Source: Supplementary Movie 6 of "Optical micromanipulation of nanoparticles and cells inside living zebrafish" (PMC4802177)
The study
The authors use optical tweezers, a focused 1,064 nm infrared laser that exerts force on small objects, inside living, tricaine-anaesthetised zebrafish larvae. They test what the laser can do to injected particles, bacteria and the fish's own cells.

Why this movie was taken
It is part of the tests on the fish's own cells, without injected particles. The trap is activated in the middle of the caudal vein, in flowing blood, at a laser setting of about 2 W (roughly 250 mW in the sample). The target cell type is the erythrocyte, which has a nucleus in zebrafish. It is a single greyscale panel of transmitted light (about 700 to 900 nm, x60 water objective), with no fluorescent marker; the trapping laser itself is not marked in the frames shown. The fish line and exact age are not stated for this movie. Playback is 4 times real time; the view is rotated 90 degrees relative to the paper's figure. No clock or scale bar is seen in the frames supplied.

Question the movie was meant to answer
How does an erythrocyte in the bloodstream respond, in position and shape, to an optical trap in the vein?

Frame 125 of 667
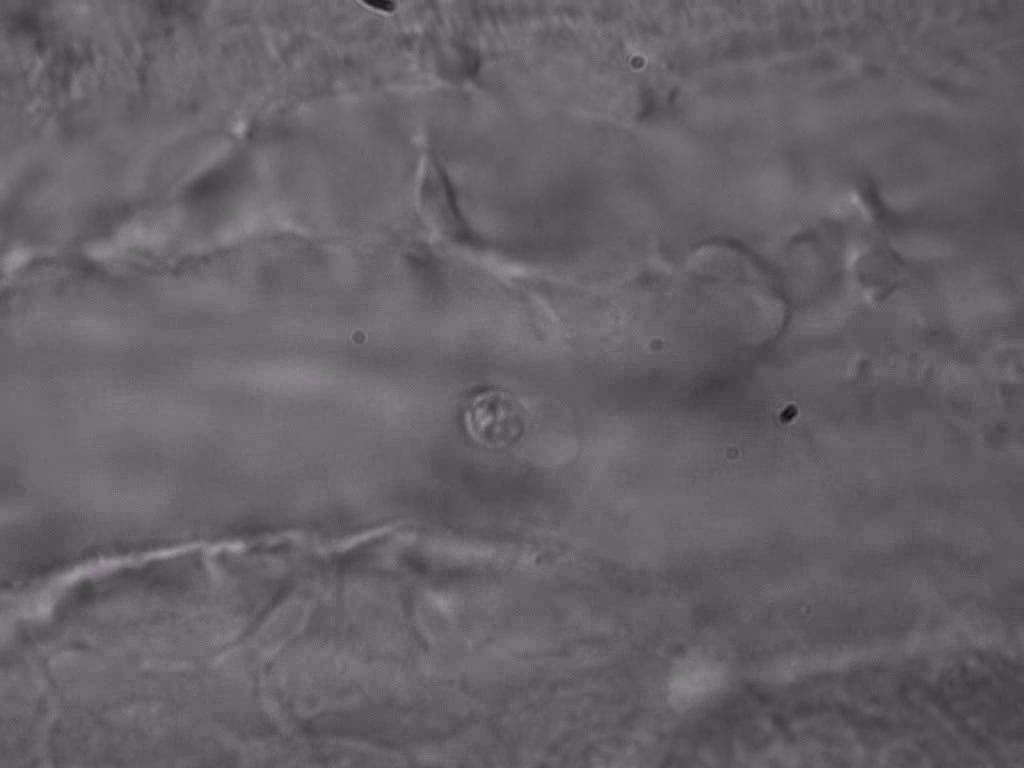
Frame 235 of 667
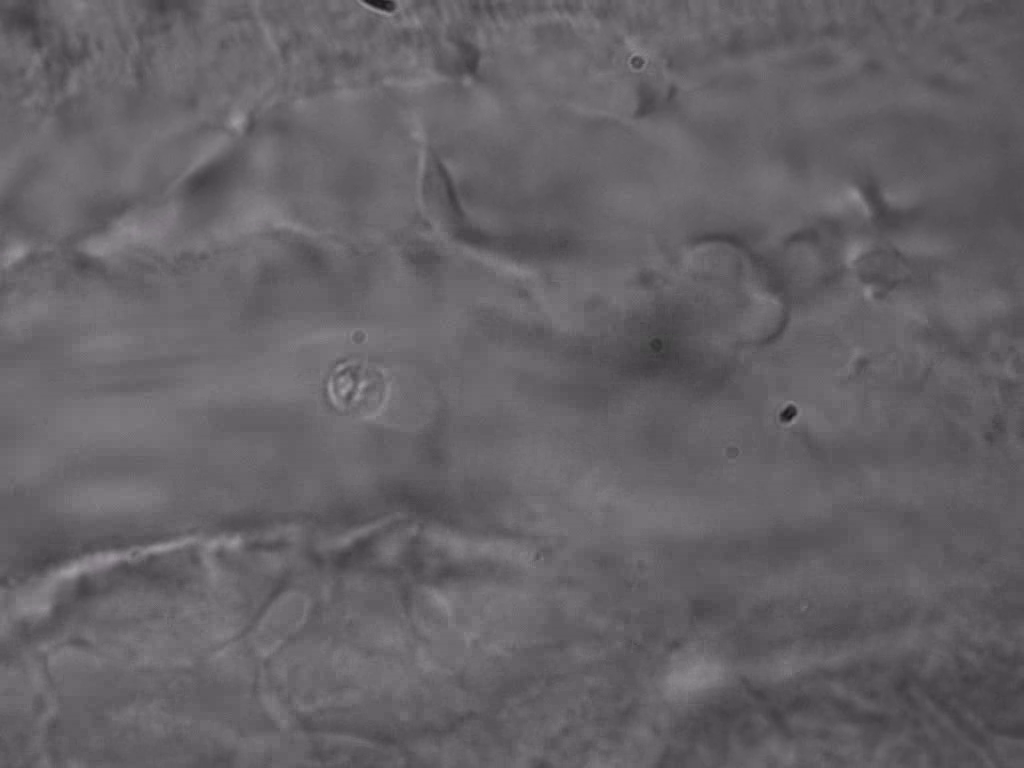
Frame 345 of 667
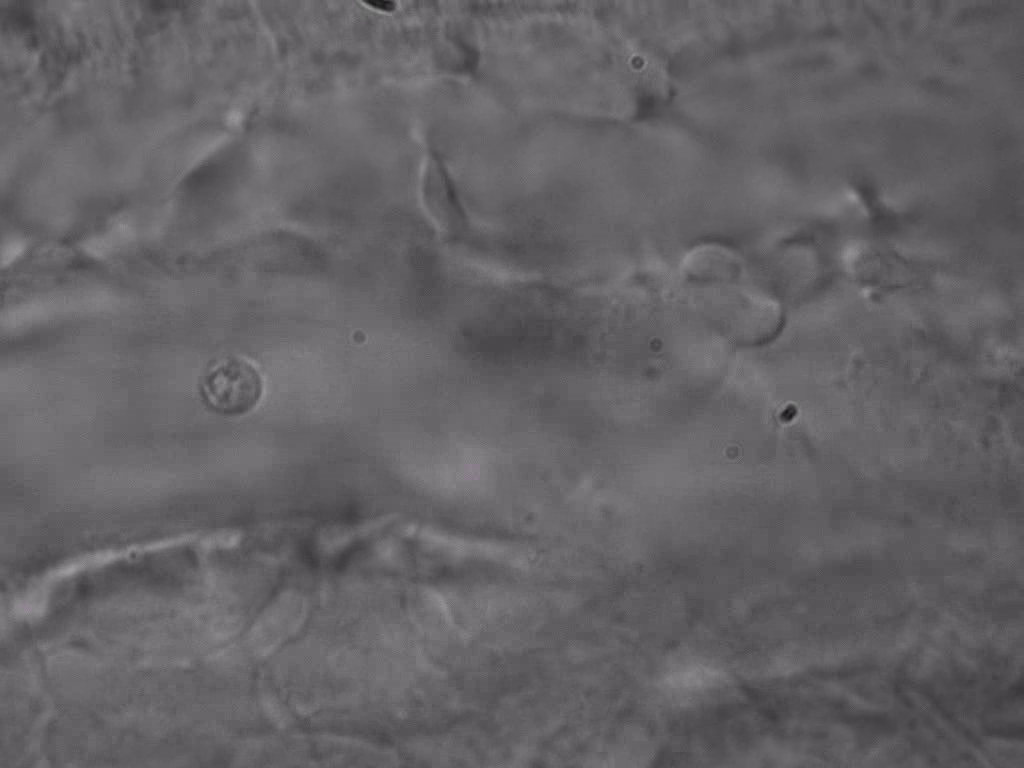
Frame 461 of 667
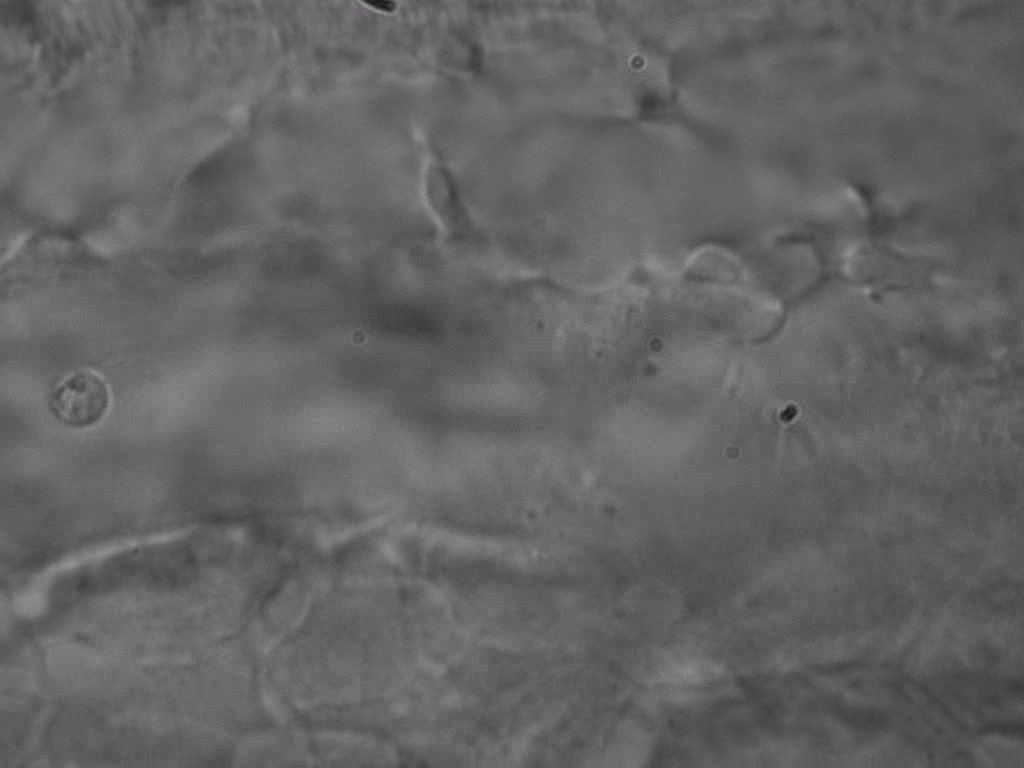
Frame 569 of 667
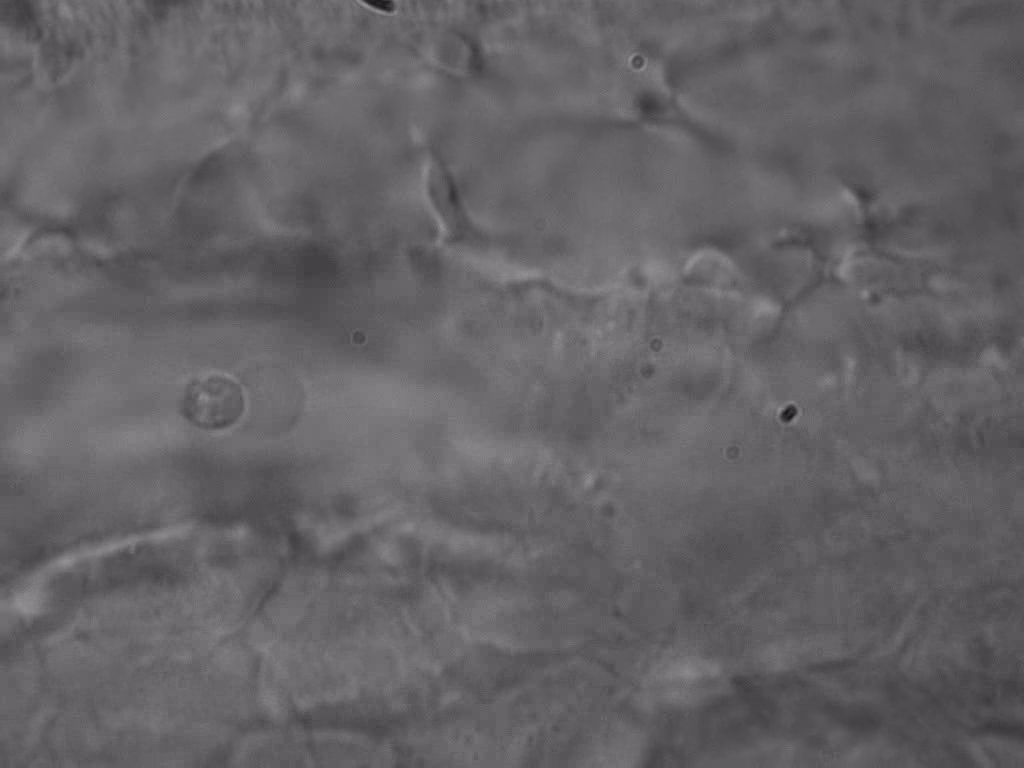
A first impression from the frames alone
The lobe is nearly contrast-free and rounds up, as expected of a swollen, haemoglobin-poor erythrocyte ghost with an off-centre nucleus. Frames: the lobe has a thin smooth edge and an interior almost matching the blood around it, and by frames 609-667 its outline is close to circular. Established knowledge: haemoglobin-rich cytoplasm has a higher refractive index than plasma, and erythrocytes that swell or lyse become spherical and pale. Inference: the cell may have swollen or leaked under the laser, leaving a nucleus inside a membrane sac. In that case the shape change would record damage as well as force. A leukocyte bleb or an out-of-focus intact cytoplasm remain possible.

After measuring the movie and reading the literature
Pale bag is probably normal cytoplasm dragged downstream
The nearly invisible sac trailing the laser-held blood cell nucleus is real, but the one comparable untrapped red cell we could measure is just as pale, so paleness alone gives no sign that the laser made the cell swell or leak.

What cannot be tested comes first. The movie shows one trapped cell, with no haemoglobin absorption, reporter, dye or release from the trap. Whether that cell leaked cannot be decided directly. What can be tested is whether its paleness is unusual.

Zebrafish red blood cells keep a nucleus. Here a laser holds a granular round body against the bloodstream and a pale bag trails behind it. The first reader suggested a swollen, haemoglobin-poor ghost.

The bag is real. It moves with the body, has a thin smooth rim, and differs from the blood by -3.1 to +5.8 grey levels in five of five fitted windows (images). It does not start at frame 115: a short lobe is seen by frames 25-31 and faintly in frame 1. Its tip goes from about 66 px to 86 px by frames 151-165, then 88-92 px in three later windows. Progressive rounding could not be measured, because circle fits were unreliable.

Paleness does not need damage. In one of one measured comparison cell, an untrapped erythrocyte in Movie 11, cytoplasm is within one grey level of its surroundings and the rim spans 4.7-9.2 levels, against 3.3-7.7 for the bag. By eye, free-flowing erythrocytes in Movie 3 also show coarse nuclei and faint cytoplasm. Trapped nucleus plus bag is about 120-124 px long; the Movie 11 cell is 124-128 px wide.

Several results point the other way. All four erythrocytes in Movie 10 have strong edges, so normal cells are not always pale. The trapped nucleus is much more textured than the Movie 11 nucleus, 8-13 against 2.6-2.9 grey levels, and its texture rises early. The bag also lengthens early. Tilt, focus or rotation may explain these, but that is inference.

The paper already describes the scene: the nucleus is trapped most strongly, and a 'bag'-like membrane is deformed by drag and resembles heat blebs. Figure 2a shows the bag at its time zero, on the side of the flow arrow. The supplement text adds nothing.

I put an intact, drag-deformed erythrocyte at about 78%, a swollen or leaky ghost at about 10% and a heat bleb at about 8%. The claim kept is narrow: for this one cell, a pale rounded bag is not evidence of haemoglobin loss. The bag itself is in the source paper.

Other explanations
1. Swollen or leaky ghost from laser damage (about 10%). For: pale lobe, rounded end, early lengthening, nuclear texture well above the Movie 11 cell and rising early, stronger contrast of the Movie 10 cells, about 250 mW in the sample. Against: 1 of 1 measured comparison cell is equally pale, nucleus plus bag is about one normal cell diameter, lobe present near the start, no growth in the later windows, strongly textured nuclei by eye in Movie 3. Not excluded: a ghost already formed when recording began would also show an early lobe.

2. Local-heating bleb on an otherwise intact erythrocyte (about 8%). For: the authors say the bag resembles heat blebs; early lengthening. Against: it stays downstream and is about the size of the whole cytoplasm; no cytoplasm rim is obvious elsewhere around the nucleus (by eye).

3. Leukocyte with a bleb (about 2%). For: granular body. Against: by eye, the granular immune cell in Movie 11 is coarser and irregular. No marker tests this.

4. Second cell or optical halo (about 2%). For: rim is very faint. Against: the lobe moves with the body over hundreds of frames, while 1 of 1 followed passing cell leaves within about 8 stored frames.

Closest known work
Nearest, opened: PMC4802177 (source). Same cell, same bag, same cause (drag on a cell held by its nucleus), with a comparison to heat blebs. What is left as new is only that the bag's paleness matches 1 measured untrapped cell and that the bag lengthens early; the ghost idea itself is not in the passages read and is not supported.
PMC9486066 (opened at zebrafish passages): red cells trapped in zebrafish tail and mouse ear; nothing there on a nucleus in a pale sac.
PMC13762588 (opened at keyword passages): nucleated erythrocyte mechanics; says direct evidence on nucleus versus cytoplasm mechanics is incomplete; no matching observation found there.
PMC7375249 (abstract only): red cells trapped in vivo to steer flow; different aim.
PMC5946108 (abstract only): stressed trout red cells in vitro lose haemoglobin and cytoplasmic density; no trap.
PMC5700206 (abstract only): 1064 nm traps can heat by 4 degrees C at 100 mW under certain conditions; heating is possible here but not shown.

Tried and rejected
Template tracking lost the cell; tracking was redone by local texture around keyframes. Free circle fits locked onto the nuclear halo or background and the mirrored control often scored as high; not used. Alignment broke in some bins after 573. The texture measure for the passing cell in the main movie sometimes locked onto the vessel wall; not used, so there is no measured untrapped nucleus from the same movie. Movie 3 nuclei were judged by eye only. Movie 5 shows mainly particles and Movie 7 is fluorescence only; neither tests the bag. Flow direction was taken from Figure 2a and one passing cell, not from a flow measurement.

